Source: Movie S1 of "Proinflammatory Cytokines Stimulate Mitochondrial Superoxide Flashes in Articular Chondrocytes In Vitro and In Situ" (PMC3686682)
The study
The authors isolate articular chondrocytes from the hip and knee cartilage of 4-week-old mice, or use intact cartilage, and image their mitochondria live, at rest and with the inflammatory cytokines IL-1β or TNF-α. Many experiments use transgenic mice expressing mt-cpYFP, a mitochondria-targeted fluorescent protein that the authors use as a superoxide sensor.

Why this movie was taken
It is part of the basic description of mitochondria in living cultured chondrocytes; no cytokine treatment is mentioned. Green marks mitochondria. The caption does not name the marker or genotype; it is probably mt-cpYFP (488 nm excitation, brighter with more superoxide) in transgenic cells, but the dye TMRM, which reports mitochondrial membrane potential, is not excluded. Single panel, confocal time-lapse, 100 frames at 1 frame per second (about 100 s), field 71 × 71 µm (about 0.14 µm per pixel). No clock or scale bar is visible in the first and last frames.

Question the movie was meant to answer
What do the mitochondria of living cultured chondrocytes look like, and what, if anything, do their position and shape do over about 100 s?

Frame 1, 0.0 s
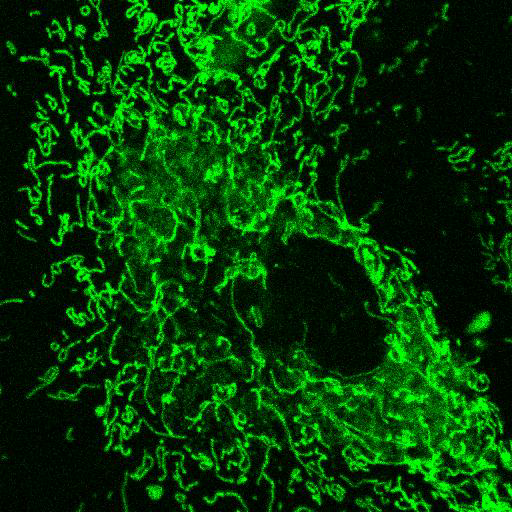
These are cultured chondrocytes, cells that normally sit in poorly vascularised, low-oxygen cartilage and draw most of their ATP from glycolysis. Their mitochondria still respire, buffer calcium and release superoxide that can act as a signal. In animal cells generally, motors carry mitochondria along microtubules, while fusion (mitofusins, OPA1) and fission (Drp1) set their length. With no cytokine mentioned, the movie probes how much of this remodelling occurs at rest within about 100 s.

The chondrocytes hold an abundant mitochondrial population, mostly separate units rather than one continuous net: short rods, hooks, long sinuous threads, and many closed rings and curled loops. They crowd around a mitochondria-poor oval nearly 20 µm across, probably a nucleus, and thin out toward the flat periphery, where individual organelles resolve clearly. The haze in the denser regions is probably out-of-focus mitochondria in thicker cytoplasm, although some unimported probe is possible. Sparse mitochondria beyond a dark gap probably belong to a neighbouring cell.

The many threads argue against wholesale fragmentation. Rings can accompany oxidative stress in other cells, but here they may simply be tubules that curled or fused end to end. One frame cannot show motion, and without a baseline, brightness cannot be read as superoxide level or membrane potential.

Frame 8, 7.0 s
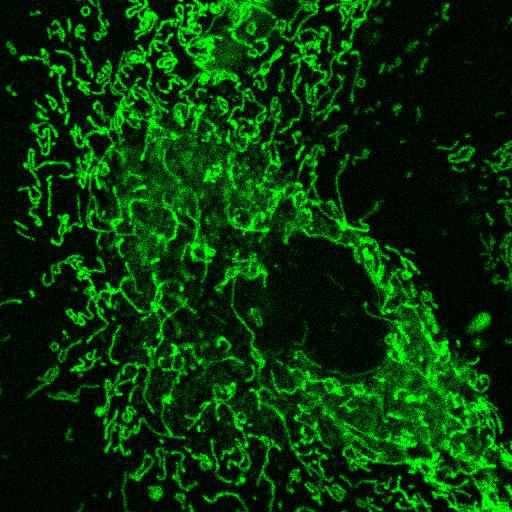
The chondrocyte's mitochondria mostly hold their places over these seven seconds while flexing slightly. In the flat periphery nearly every rod, hook and ring can be matched to itself, with shifts well under a micrometre. Motors in other cells commonly move mitochondria at several tenths of a micrometre per second, so sustained transport should have carried an organelle a few micrometres by now; none clearly makes such a run. The organelles are probably tethered to or caged by the cytoskeleton, with small forces and thermal motion bending them in place.

The clearest change is a meeting of neighbours: in the flat cytoplasm beyond the thick zone, two threads whose ends lay just apart look continuous by about 6 s. Fusion would do this, but so would contact closer than the image can resolve; in other cells, contiguous mitochondria need not share matrix protein (PMC3981180). In the thicker cytoplasm beside the nucleus, threads sharpen or fade, which drift through the focal plane explains as well as real reshaping. No single mitochondrion brightens abruptly, so there is no evident superoxide-type flash, if the probe is mt-cpYFP.

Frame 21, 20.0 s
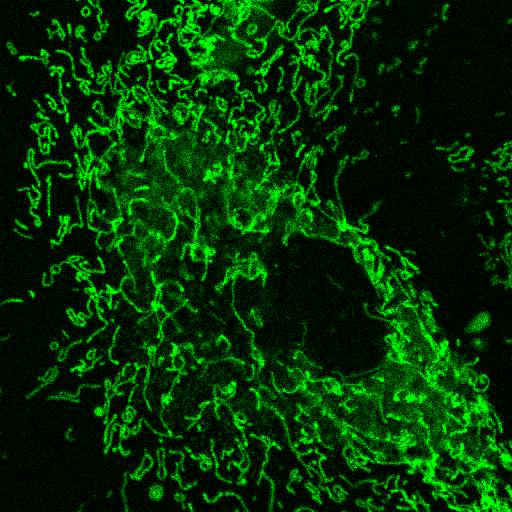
The chondrocyte's mitochondria remain anchored. Over these 13 s, a motor-driven run at a few tenths of a micrometre per second would cover roughly 4 µm, yet the peripheral rods, hooks and rings stay recognisable in place, only bending or shifting slightly. Rings stay rings and long threads stay long, so these shapes are stable on this timescale rather than brief intermediates of fusion or fission.

The thicker cytoplasm again changes most, and gradually. On the side of the nucleus toward the broad cell body, short rods become more distinct and a faint thread comes to look continuous with an arching one by 18–20 s, while the surrounding haze thins a little. Beyond the nucleus, another thread becomes visible. Vertical drift of mitochondria, or of the focal plane, probably explains this better than growth or fusion, since a crossing at another depth would look the same. No single mitochondrion shows a clear flash-like rise and decay.

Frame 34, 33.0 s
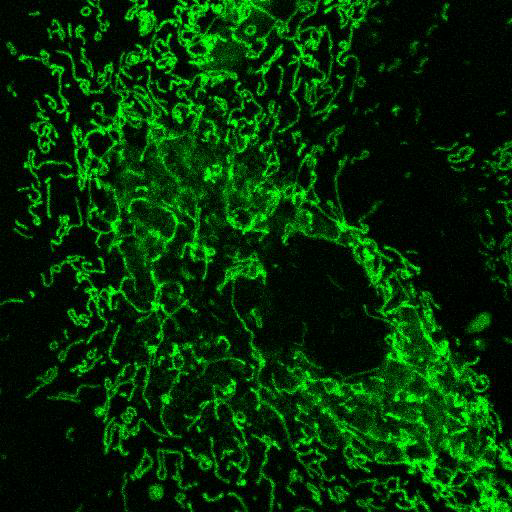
The chondrocyte probably divides one of its mitochondria in this interval. In flat cytoplasm well away from the nucleus, a long curved thread that had been continuous dims at one point from about 26 s, and by 32–33 s a dark gap of a few tenths of a micrometre separates a short cup from a long limb. The edges of both pieces stay sharp, so this is not simply a tubule dipping out of focus. Local thinning and then separation is what Drp1 and its partners produce in other animal cells, but no fission protein is visible, and two mitochondria that only touched end to end could also part.

Elsewhere the population stays anchored, and peripheral rods, hooks and rings still match one to one. At the margin of the thicker cytoplasm, neighbouring tubules bow gradually, so the gaps they enclose look rounder, probably as slack shifts between held points. Deeper in, the faint arch capping an upright thread stays visible while a slanting thread beside it becomes clearer; depth still makes apparent joins there undependable. No isolated mitochondrion shows a convincing flash.

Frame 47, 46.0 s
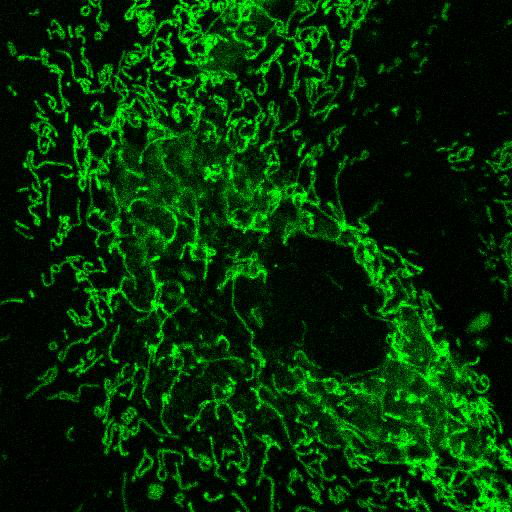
The two pieces of the parted mitochondrion move away from each other, which strengthens the case for division. Their gap widens from about 0.4 to 1.1 µm between 33 and 46 s, roughly 0.05 µm per second, mainly because the end of the long limb draws back while the cup's facing end hardly moves. Recoil of a stretched tubule or a weak pull on the limb would both fit.

The opposite change happens in flat cytoplasm elsewhere in the cell. Two thread ends that started about a micrometre apart come together and look continuous from about 40 s. Fusion is possible, but so is end-to-end or side-by-side contact.

Most other mitochondria remain anchored while their curvature changes. Near the nucleus, a bowed tubule below the broad cell body flattens slightly. One small, almost closed ring beside the thick zone becomes an open hook by 36–39 s; because its ends seemed to meet only loosely, uncurling is likelier than breakage. No single mitochondrion shows a clear flash-like brightening and decay.

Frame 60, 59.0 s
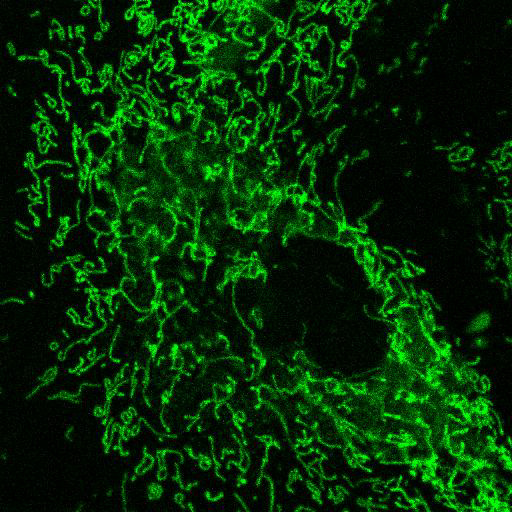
The divided mitochondrion does not rejoin: its gap grows from about 1.1 to 1.5 µm by 59 s, more slowly than before, as expected if an initial tension is relaxing. The thread ends that met at about 40 s still look continuous, so that contact, or fusion, has lasted nearly 20 s.

The rest of the population remains anchored, and peripheral rods, hooks and most rings match one to one. Bending and tilting continue locally. At the upper edge of the thick cytoplasm, a tubule that curved toward its neighbours comes to look straighter and steeper while its free-looking end barely moves. Within the thick cytoplasm, a short rod that lay flat above a hooked tubule begins to tilt from about 50 s, turning one end toward it, probably under small cytoskeletal forces. A broad arch there weakens at its crown, leaving a left segment and a right limb with a short spur; since everything lies at mixed depths here, drift through the focal plane is the simpler reading. No single mitochondrion shows a convincing flash.

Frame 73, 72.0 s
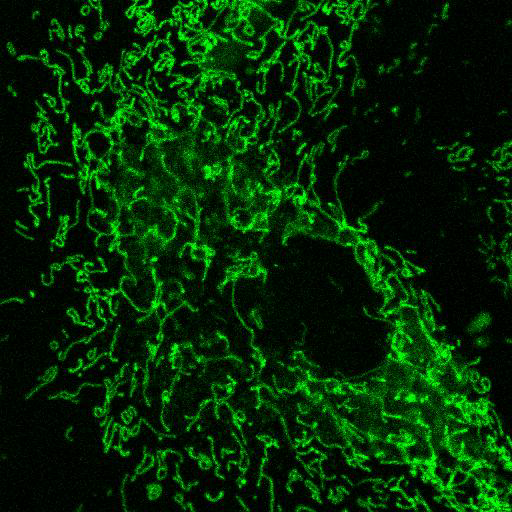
The two products of the probable division keep separating, but slowly, to about 1.8 µm at 72 s, while the short cup curls its cut end upward. A free piece that reshapes on its own is hard to explain if the original tubule were intact at another depth. The thread ends that met earlier remain together.

The other mitochondria stay anchored, now for over a minute; the long thread beside the nucleus keeps its course, and none has made a sustained motor-driven run. Tubules at the margin of the thick cytoplasm still frame a rounded gap. Inside it, the short rod continues to tilt, and its lower end comes close to the hooked tubule below, as if pivoting about a held point. The faint arch over the upright thread stays visible throughout, so it gives no sign of fusing or dividing.

Below the nucleus, a long descending thread begins to dim in its upper-middle stretch, probably as that part leaves the focal plane. No isolated mitochondrion shows a convincing flash.

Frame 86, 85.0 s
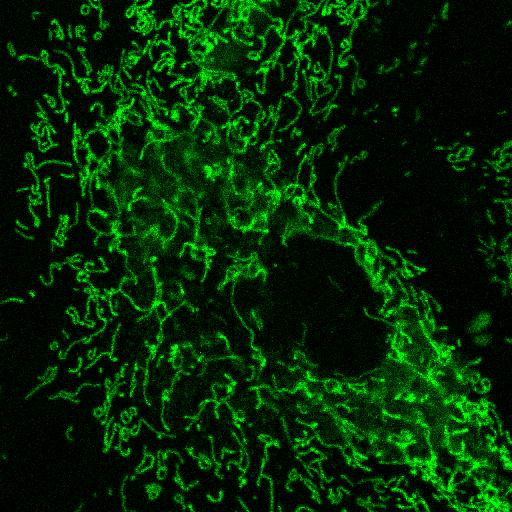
Below the nucleus, a long descending mitochondrion loses its upper-middle stretch, leaving a separate-looking lower segment by about 81 s. This differs from the earlier probable division: the upper remnant blurs and fades gradually over a long stretch, and the end of the lower segment does not draw back. Part of the tubule tilting out of focus explains it better than fission, though a break is not excluded. The earlier division products, by contrast, have nearly stopped separating, at just under 2 µm, so whatever pulled or relaxed them is largely spent.

The other mitochondria remain held in place, and the long thread beside the nucleus keeps its course. In the thick cytoplasm, a bowed tubule beside the upright thread comes to look longer and smoother, and the faint arch over that thread persists. On the cell-body side of the nucleus, a curled tubule opens from a rounded bend into a looser curve, probably slack shifting between held points. No single mitochondrion shows a convincing flash.

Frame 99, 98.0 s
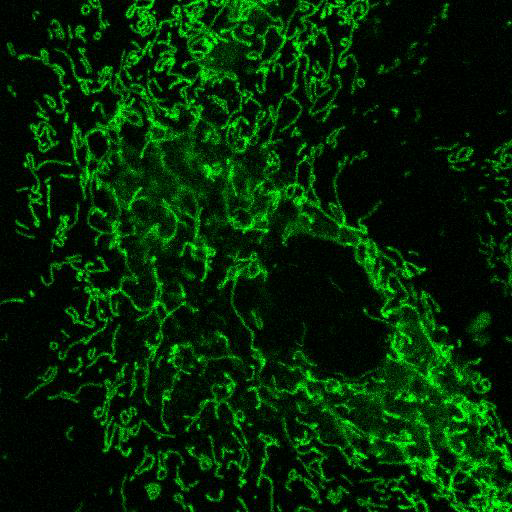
The chondrocyte's mitochondria end the recording close to where they began. In the flat cytoplasm, no bright mitochondrion turns up more than about 1 µm from a place that held one at the start, although even slow transport at 0.1 µm per second would have covered nearly 10 µm. Tethering or cytoskeletal caging remains the likely explanation, although neither is visible.

Within the thick cytoplasm, the tilted short rod lines up with the upright limb of the hooked mitochondrion below it, so by 98 s the two look like one straight, slanting rod with the rest of the hook as a side branch. This is a meeting of two organelles, not one hook unbending; it could be contact, overlap at different depths or the start of fusion.

The two pieces of the probable division stay apart, with no further clear separation, and the thread below the nucleus does not regain its lost stretch. No single mitochondrion shows a convincing flash. At rest, this population looks positionally stable but flexible, with only occasional changes in which mitochondria are joined.

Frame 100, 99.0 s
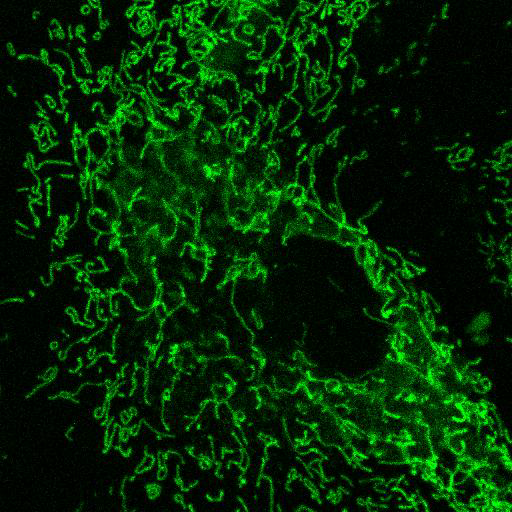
The chondrocyte's mitochondria do not visibly change over this last second: rods, hooks, rings and the long thread beside the nucleus all stay in place. In the thick cytoplasm, the slanting rod, the upright thread and its side limb keep their shapes, and the small differences in grain and sharpness are no larger than frame-to-frame noise. This fits the earlier picture of bending and depth changes that build up over several seconds rather than abrupt jumps.

One second is a weak test on its own. A motor working at 0.5 µm per second would move an organelle only about half a micrometre, and superoxide-type flashes in other cells take several seconds to rise and decay. No mitochondrion starts an obvious brightening here, so the conclusion still rests on the whole recording: a resting population probably held by the cytoskeleton, flexible between held points, with one probable division and a few end-to-end meetings that may or may not be fusion.

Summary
These cultured chondrocytes keep an abundant population of mostly separate mitochondria: rods, hooks, long threads and rings around a probable nucleus. From 0 to 99 s, nearly all stay within about a micrometre of their starting places, without a sustained motor-driven run. This suggests tethering or cytoskeletal caging, although neither is visible. Between held points the tubules bend and tilt: tubules at the margin of the thick cytoplasm come to frame a rounder gap by 33 s, an almost closed ring uncurls by 36–39 s, and a short rod turns steadily from about 50 s. One long mitochondrion in flat cytoplasm thins from about 26 s, parts by about 32 s, and its pieces separate to nearly 2 µm by 85 s: a probable division. Three pairs meet, at about 6 s, 40 s and 90–98 s, by contact or fusion. A thread below the nucleus loses its middle by about 81 s, more likely through depth. Mitochondrial signal falls by nearly 30%, probably from bleaching, and no mitochondrion shows a convincing flash.

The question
The movie answers clearly what the mitochondria look like and, over about 100 s, whether they travel. They are numerous, mostly discrete, and range from short rods to long threads, with many rings. They keep their places: even slow transport at 0.1 µm per second would have covered nearly 10 µm, and none is seen, although some free ends withdraw by one to two micrometres. Most shapes change only by bending. Lasting changes in connection are rare, with one probable division and a few meetings in view. A single focal plane and a single marker cannot show whether membranes or contents are shared, separate fusion from contact, or follow tubules in thicker cytoplasm. Nor can they exclude slower transport, or say whether intact cartilage behaves similarly.

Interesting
First, the curved mitochondrion that parts looks like resting fission: it thins locally, stays sharp, and its gap opens at about 0.05 µm per second before slowing almost to a stop. That time course suggests a tubule under tension relaxing after the cut. I am confident of the separation and fairly confident of division, but two mitochondria that had only touched remain possible. Fast z-stacks with labelled Drp1 would test this.

Second, the meetings last. The threads that join by 6 s and 40 s still look joined at 98 s. In other cells, contiguous mitochondria can remain joined without exchanging matrix protein (PMC3981180), so persistence does not prove fusion. Photoactivated matrix protein would show whether contents mix.

Third, many rings and elongated loops persist to 99 s, and a few faint threads stay within the probable nuclear outline. The rings could be fused-end doughnuts, curled tubules or swollen mitochondria with dim interiors; the one that uncurled favours curling for at least some. The faint threads may lie above or below the nucleus. Electron microscopy of the same cell, and z-stacks with a DNA label, would settle both.

